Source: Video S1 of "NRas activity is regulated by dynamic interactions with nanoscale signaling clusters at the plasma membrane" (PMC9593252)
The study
The authors use two-color photoactivated localization microscopy (PALM), which locates single molecules to about 20-30 nm, to map NRas and associated signalling proteins at the plasma membrane of melanoma cells.

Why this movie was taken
It is part of the live-cell description of NRas and BRAF during EGF stimulation. Patient-derived 108T melanoma cells (wild-type NRAS and BRAF, NF1-H1366Q) were transfected with PAmCherry-NRas (red) and PAGFP-BRAF (green), dropped onto EGF-coated coverslips and imaged in TIRF mode from first contact. It is a single panel; yellow means red and green signal overlap. Images are reconstructed from single-molecule localizations, with 250 camera frames per image and an effective time resolution of 5 s; live recordings were 12,000 camera frames at 50 fps (about 4 min). The movie is stated to play at 4x rate; no clock is visible in the frames supplied, and the exact interval between movie frames is uncertain. Scale bar 2 µm.

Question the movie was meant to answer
How are NRas and BRAF distributed at the plasma membrane, individually and relative to each other, and does this change over time on an EGF-coated surface?

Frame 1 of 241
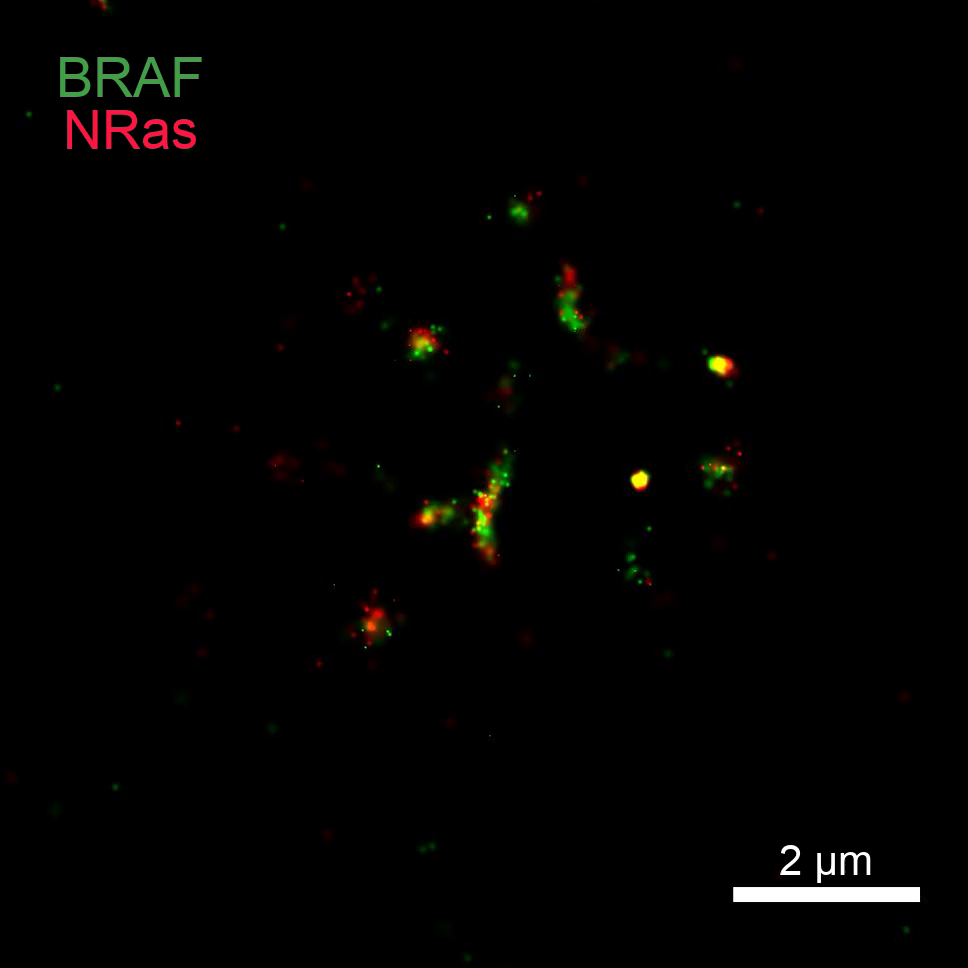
The melanoma cell is just touching down on EGF-coated glass, and NRas and BRAF are visible only where its membrane has come within TIRF range, roughly 100-200 nm. NRas is a lipid-anchored GTPase on the inner leaflet. In other work, EGF-bound receptor recruits Grb2 and SOS, which load Ras with GTP; Ras-GTP then draws autoinhibited BRAF from the cytosol to the membrane, starting MEK-ERK signalling. NF1 normally speeds Ras inactivation, and the H1366Q change probably weakens this brake. The experiment asks whether the two proteins share membrane domains, and whether that arrangement changes as EGF contact grows.

At this moment both proteins occupy separate patches about 0.3-0.5 µm wide and a ridge over 1 µm long, spread across several micrometres with almost nothing between them. These are probably tips of microvilli or ruffles making first contact, so the patchiness may reflect membrane shape rather than signalling clusters. Within patches the proteins mix incompletely: NRas-rich and BRAF-rich stretches alternate along the ridge, with small overlaps. BRAF is therefore already near the membrane, though sharing a patch does not prove binding, and TIRF can also catch cytosolic BRAF. The two compact, saturated spots of complete overlap could be fiducial markers, so I would not count them as co-clusters yet.

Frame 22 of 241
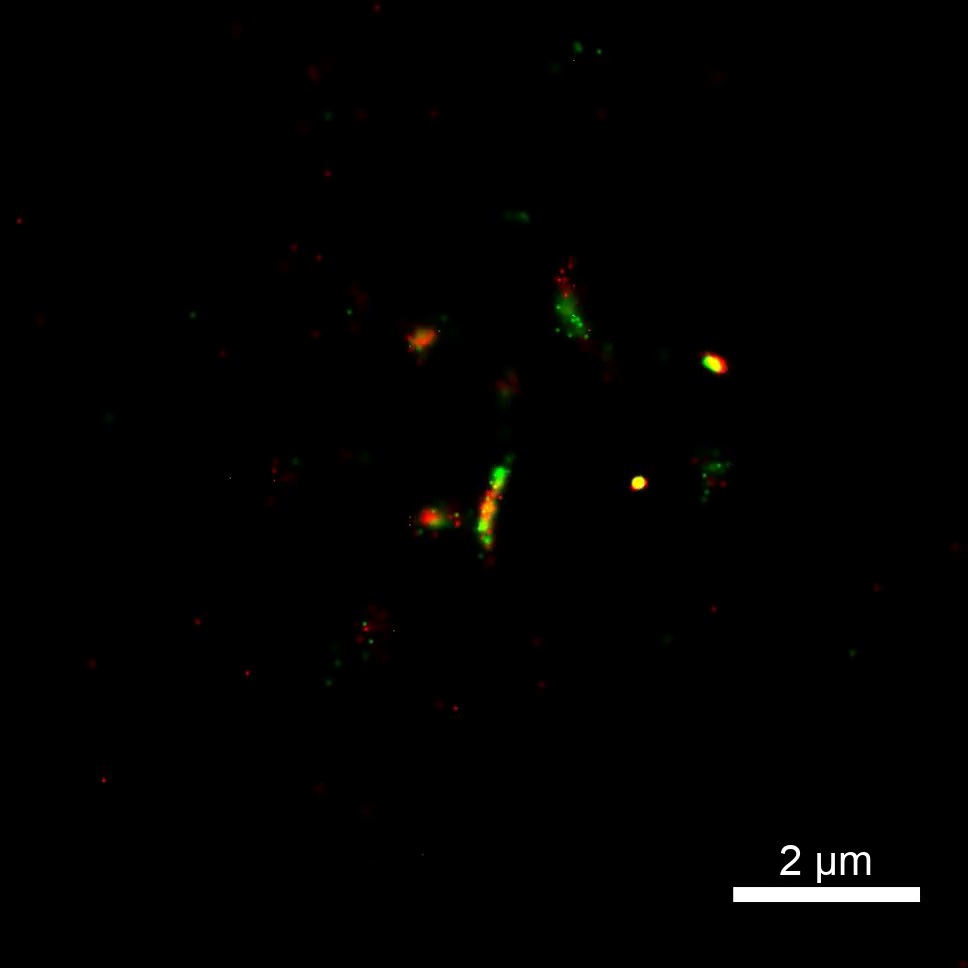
The cell holds on to its first contact sites rather than spreading: no broad adhesion zone forms between the patches over what is about 20 s if one frame is about a second. NRas and BRAF keep appearing in the ridge, its neighbouring patch and the patch above it, although the individual molecules detected change from frame to frame. A freely diffusing membrane protein would typically cross one of these patches within seconds, so this persistence suggests trapping by membrane shape, local confinement or steady replenishment.

The ridge still has a BRAF-rich end and a mixed middle, and the upper elongated patch keeps NRas at one tip and BRAF about 0.2 µm away. This makes stable partial segregation more likely than chance sampling. Mixing within the small round patch fluctuates, so its present NRas bias is not a trend.

Two small BRAF-rich patches faded early and the lower NRas-rich patch more gradually, probably through membrane withdrawal or depletion of activatable molecules. The two saturated spots are not constant either: the lower contracts steadily from about 0.17 to 0.14 µm across, losing both proteins in parallel, and the upper shrinks less. The cause could be fewer detected molecules or tighter packing, or a bleaching marker, so this does not support the fiducial reading.

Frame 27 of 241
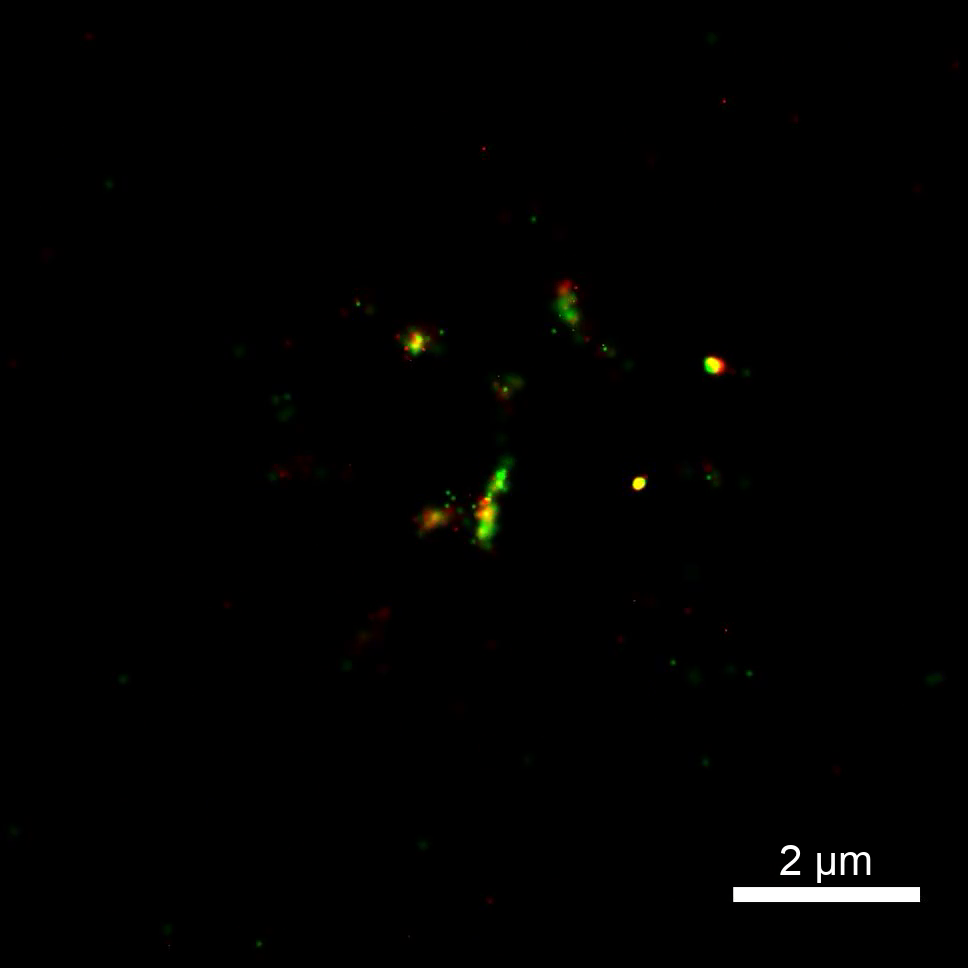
The cell keeps its few contact sites, and the ridge and its left-hand neighbour look less and less like separate islands. Both NRas and BRAF molecules repeatedly appear in the roughly 0.3 µm gap between them, as they already did during the previous interval. The two sites are therefore probably parts of one membrane fold, with a middle that approaches the glass less closely. Molecules may pass between them, but without single-molecule tracks exchange remains a guess.

BRAF still dominates the ridge's upper end, with NRas richest in its middle, and the upper patch keeps NRas at its tip. The round patch swings between NRas-leaning and evenly mixed, so its current overlapping core is not evidence of EGF-driven recruitment. Over probably about 5 s, sampling of a few activated molecules could produce such swings.

The weak mixed patch at the right thinned early and stayed sparse, probably from membrane lifting or fewer activated molecules. Neither protein shows a sustained gain in co-localization.

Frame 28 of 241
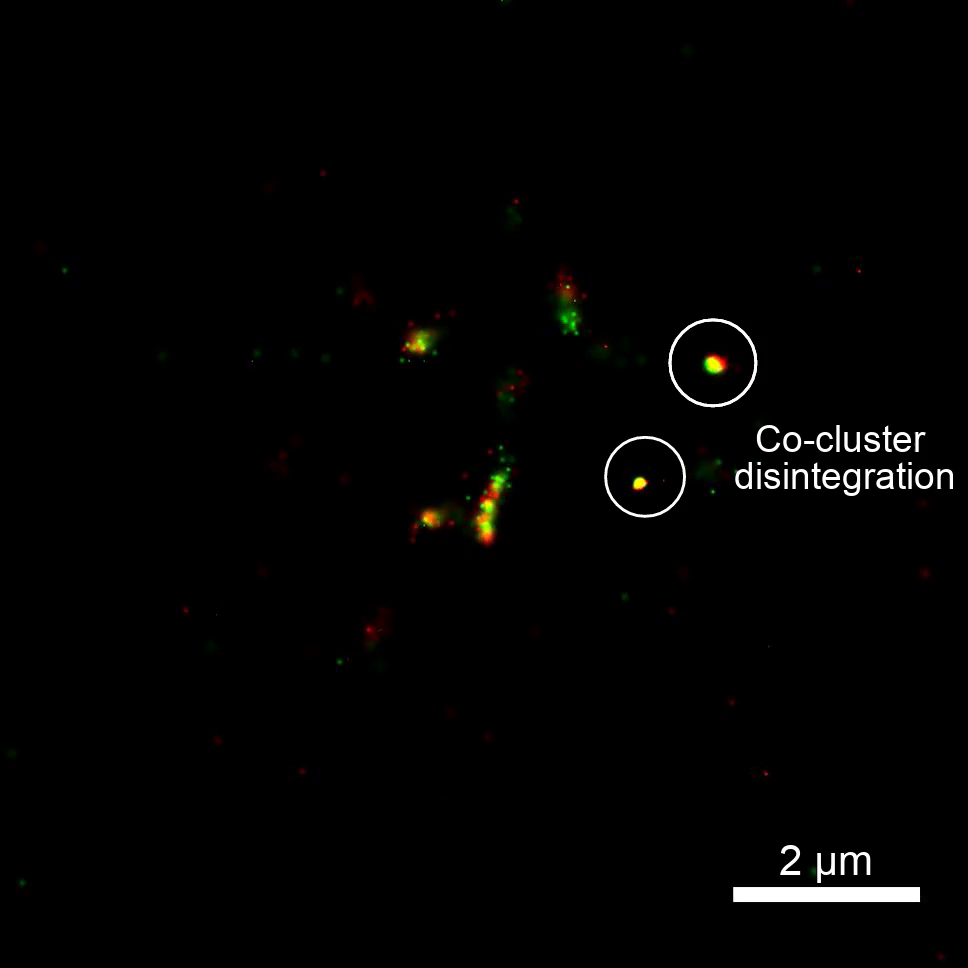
The two compact spots now have to be taken seriously as dense NRas-BRAF assemblies: the authors circle them as co-clusters that disintegrate, so my fiducial reading looks wrong, or at least needs testing against what follows. Neither has come apart yet. Both remain tight, with NRas and BRAF almost fully overlapping. The upper is about 0.2 µm across with an NRas fringe on one side, while the lower has shrunk slowly from 0.17 µm at first contact to about 0.12-0.13 µm, a steady trend rather than flicker.

If they do break up, release of BRAF as Ras-GTP is hydrolysed would probably remove BRAF before NRas, whereas endocytosis, membrane lifting or bleaching could remove both. The slow shrinkage so far takes both proteins together. Molecules spreading outward would favour true dispersal.

Elsewhere, the cell keeps the same contact sites. The upper elongated patch still holds NRas at its tip and BRAF at the opposite end, supporting stable segregation. In the ridge, BRAF stays at the upper end, but NRas now appears at the previously BRAF-rich lower end, so mixing there fluctuates, probably through sparse sampling.

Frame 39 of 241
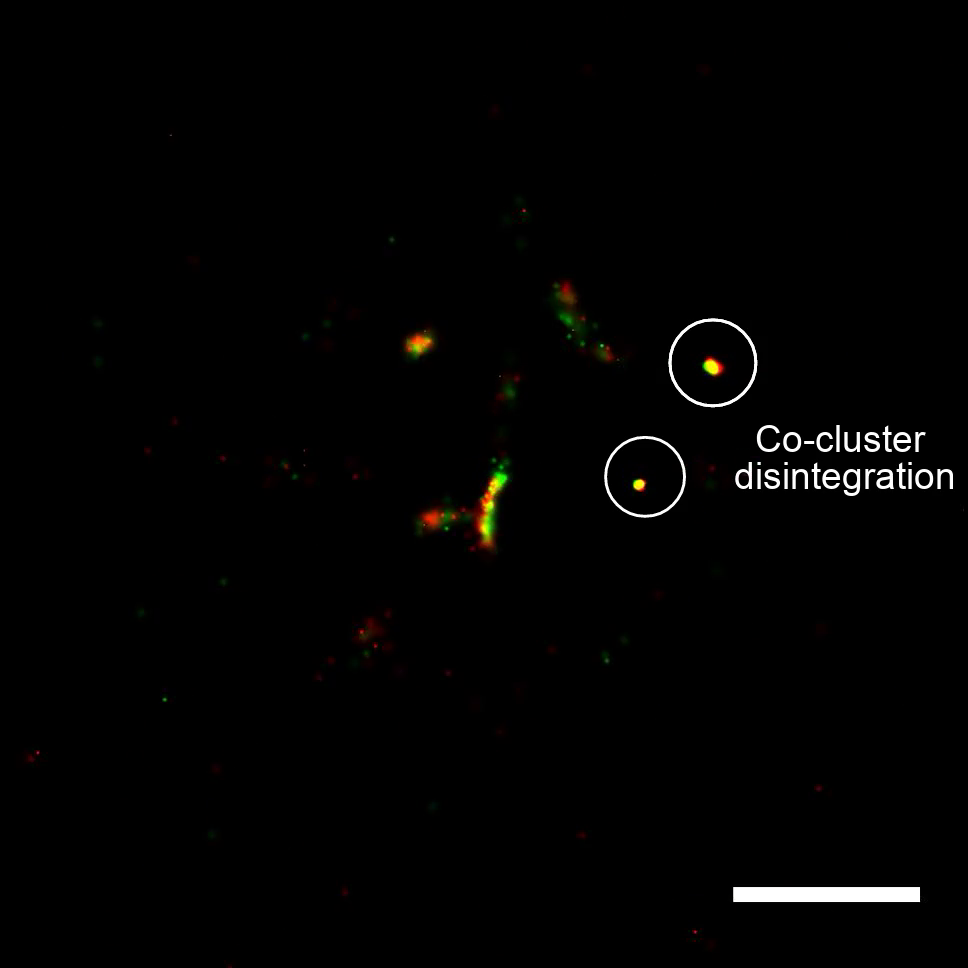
The upper elongated contact site grows toward the circled clusters, from about 0.65 to 1 µm over probably 10 s. Faint NRas and BRAF were already there, but both proteins now recur more densely along the extension and end in a small mixed patch. The cell has probably brought more of one fold into TIRF range; lateral spread of molecules is less likely, because NRas still holds the original tip with BRAF beside it.

The ridge keeps BRAF at its upper end, and in several frames NRas lies along the flank facing its neighbour with BRAF on the opposite flank. A simple channel offset is unlikely, since the upper circled cluster has its NRas fringe on the other side and the lower one shows almost no offset at all. Both proteins keep appearing in the gap to the neighbour, supporting one continuous fold.

The circled co-clusters remain overlapping and become still more compact, the lower one shrinking to about 0.11 µm across and the upper one to just under 0.2 µm. There is no ordered loss of BRAF and no outward scatter, so disintegration has not visibly begun and the fiducial question stays open.

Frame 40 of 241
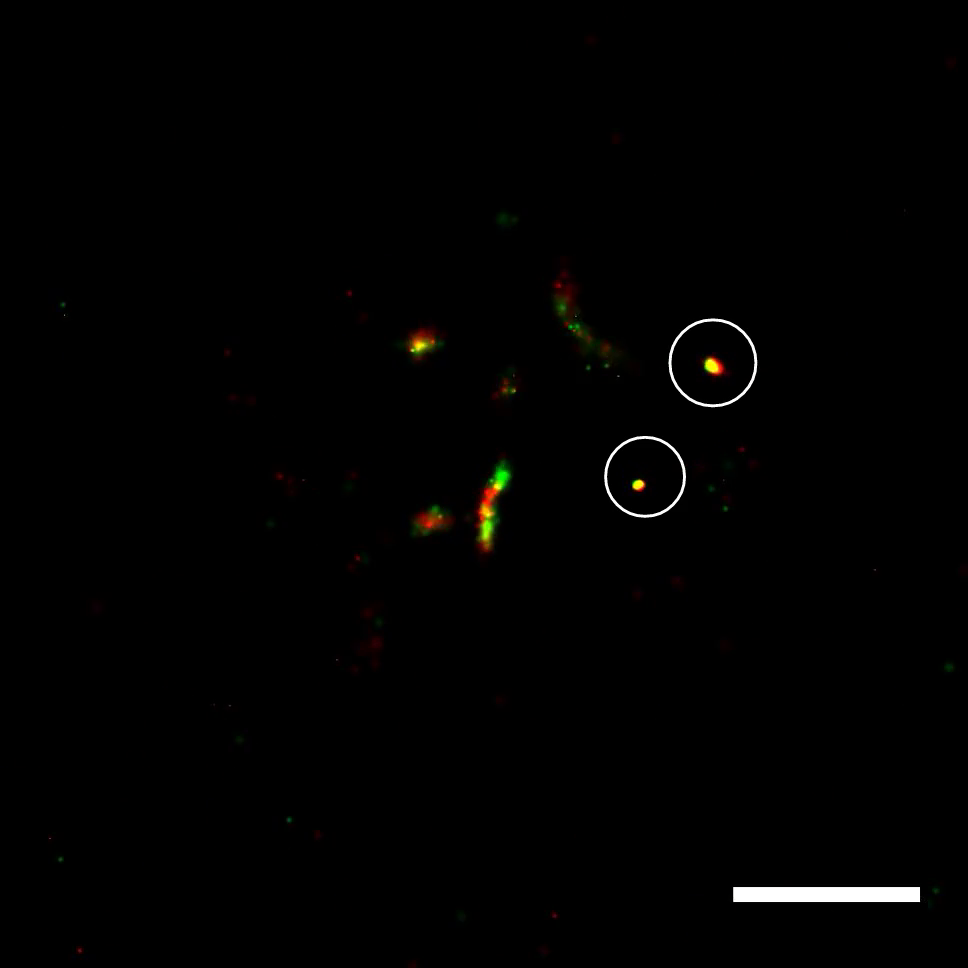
The cell does not visibly rearrange its contacts in this single step, and the circled NRas-BRAF co-clusters have not come apart: both stay compact and overlapping, and the upper one keeps its NRas fringe on the same side. Their saturated display could still hide a modest loss of either protein. The few NRas and BRAF molecules beside the lower cluster are not good evidence of dispersal, because they lie where the weak right-hand patch was already present.

The extended upper site now samples as a more continuous arc, with NRas still at its original tip and BRAF beside it. Since the individual localizations differ but the outline recurs, this supports a persisting membrane fold visited or occupied by changing sets of detected molecules.

The ridge again has BRAF at its upper end and NRas just below. The gap to its neighbour is almost empty, so that bridge is sampled only intermittently; this neither shows separation nor rules out one continuous fold.

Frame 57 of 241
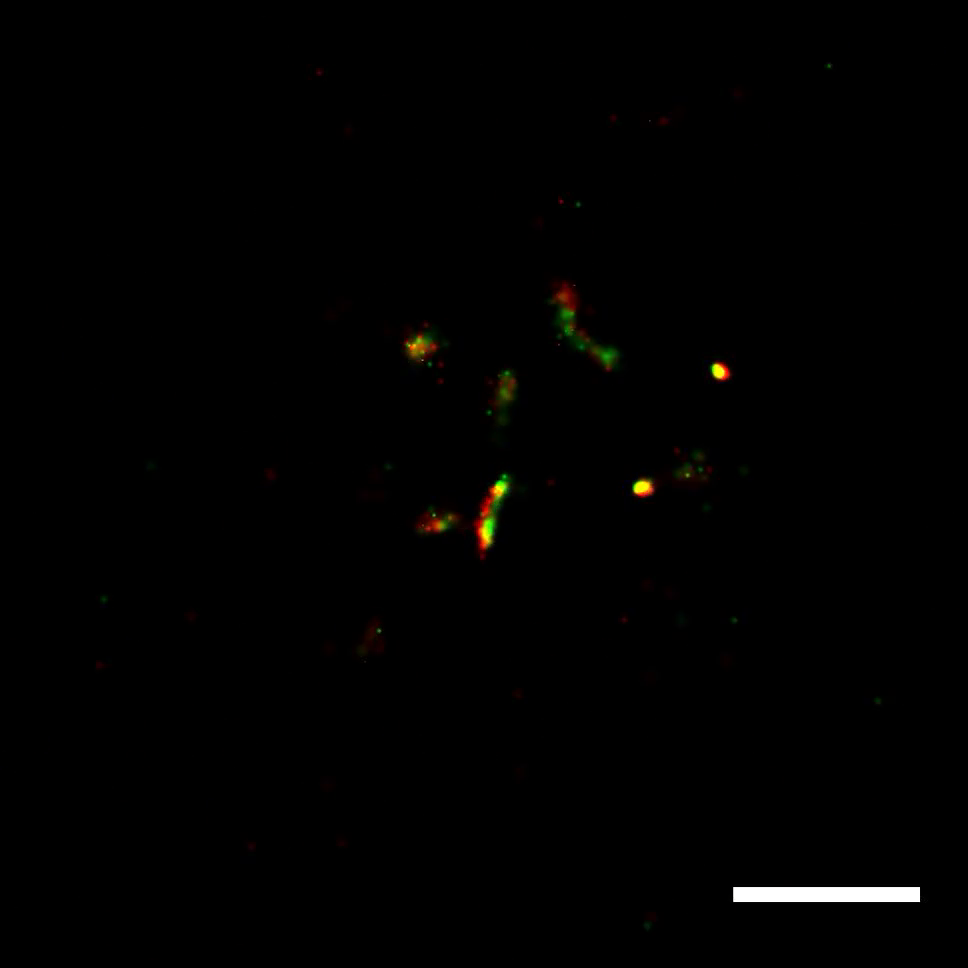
The lower NRas-BRAF co-cluster reverses its slow contraction and broadens instead of breaking up: it jumps from about 0.11 to 0.16 µm in one early step, then widens gradually to nearly 0.19 µm. Both proteins increase together and still overlap, so there is no sign of BRAF leaving first. The cause could be added molecules, looser packing or a second patch of membrane touching down beside the first. The jump moves the cluster's centre by about 0.05 µm, and the upper co-cluster makes a similar move slightly later while the left patch stays put. Local movement of the membrane on this side therefore fits better than drift of the whole field. The upper co-cluster stays compact.

A sparse trail of NRas and BRAF now recurs between the lower cluster and the weak right-hand patch, and the cluster elongates roughly along it. They may share a faintly contacting membrane fold; the trail could also be escaping molecules, but no outward order is visible.

In the ridge, NRas again favours the flank facing its neighbour and BRAF the opposite flank. Molecules of both proteins repeatedly bridge the gap, so the empty gap in the last note was probably sparse sampling. The upper site keeps NRas at its tip, while its extension alternates between NRas- and BRAF-rich. A faint site between the left patch and the ridge also begins to recur more densely.

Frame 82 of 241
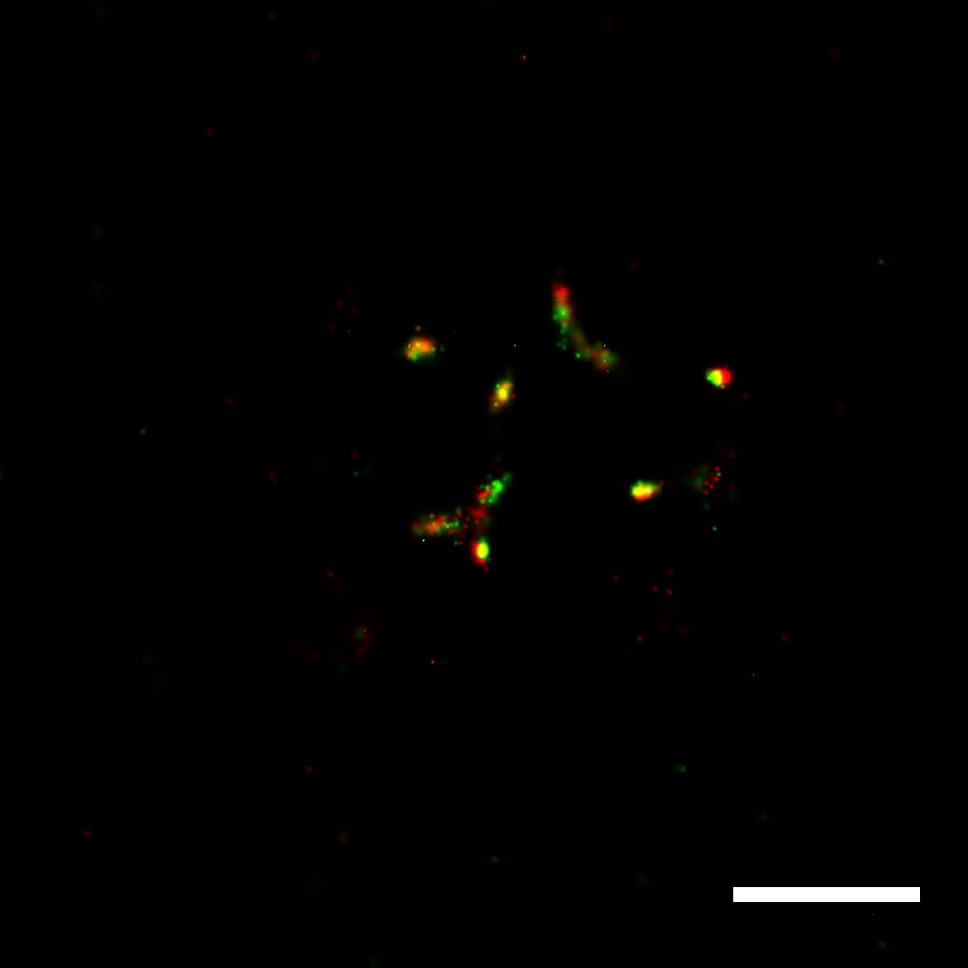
The cell builds two new compact NRas-BRAF assemblies from existing membrane contact. The ridge's lower end condenses over probably the first 10-15 s, then holds at about 0.2-0.25 µm while the middle of the ridge thins to sparse, NRas-rich molecules. At the same time, the faint site between the left patch and the ridge more than doubles its signal and becomes a dense mixed patch about 0.2 µm wide, with both proteins rising together. Because the cell can build such spots, my fiducial reading of the circled clusters is considerably weaker. EGF receptors held by the coated glass may gather Ras-GTP and BRAF there, but a fold pressing down on, or pulling back to, a tight contact point could concentrate both proteins without binding.

The ridge's upper end stays BRAF-rich, and both proteins now recur across the junction with the left-hand neighbour, further supporting one branched fold.

The circled co-clusters begin to loosen: NRas widens beyond the upper overlap, and the lower cluster lengthens toward the weak right-hand patch with a fluctuating NRas-rich tail. BRAF remains in both cores, so loss of BRAF first is not supported. The fringes face differently from that on the new ridge-end cluster, making a uniform channel offset unlikely.

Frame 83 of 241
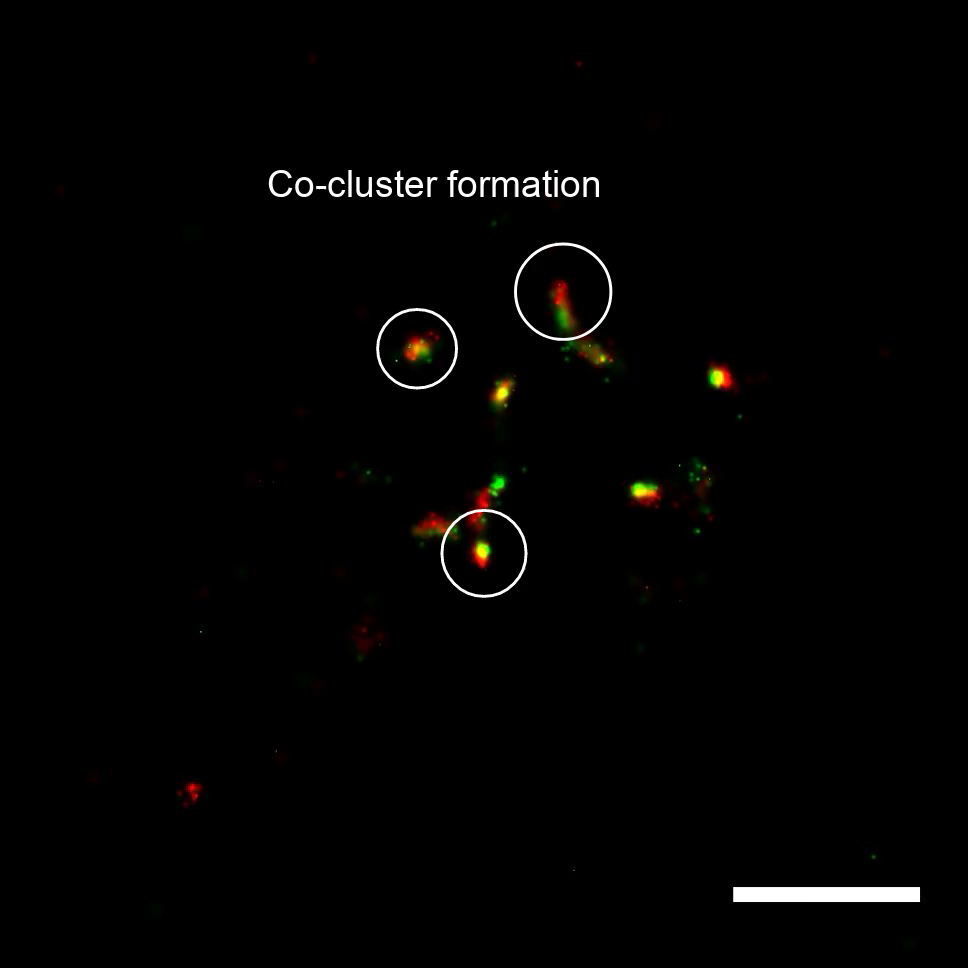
The melanoma cell adds no new NRas-BRAF assembly in this single step, but the authors now circle three sites of co-cluster formation, and these are at different stages. The ridge's lower end is already compact, with a mixed core about 0.2 µm across, which matches the condensation I described. Its NRas fringe has moved from the flank to the lower edge, so the fringe probably reflects changing sampling or loosely held NRas rather than a fixed border.

The other two sites have not condensed. The upper site still keeps NRas at its tip and BRAF just below, and the left round patch is loose and NRas-leaning with a small overlap. If active NRas recruits BRAF there, BRAF should build up within the NRas-rich zone; a retracting fold would instead shrink and concentrate both together.

The earlier co-clusters keep their BRAF-containing cores, with NRas extending beyond them. A small NRas-only spot far from the other contacts could be a new touchdown or a few blinking molecules.

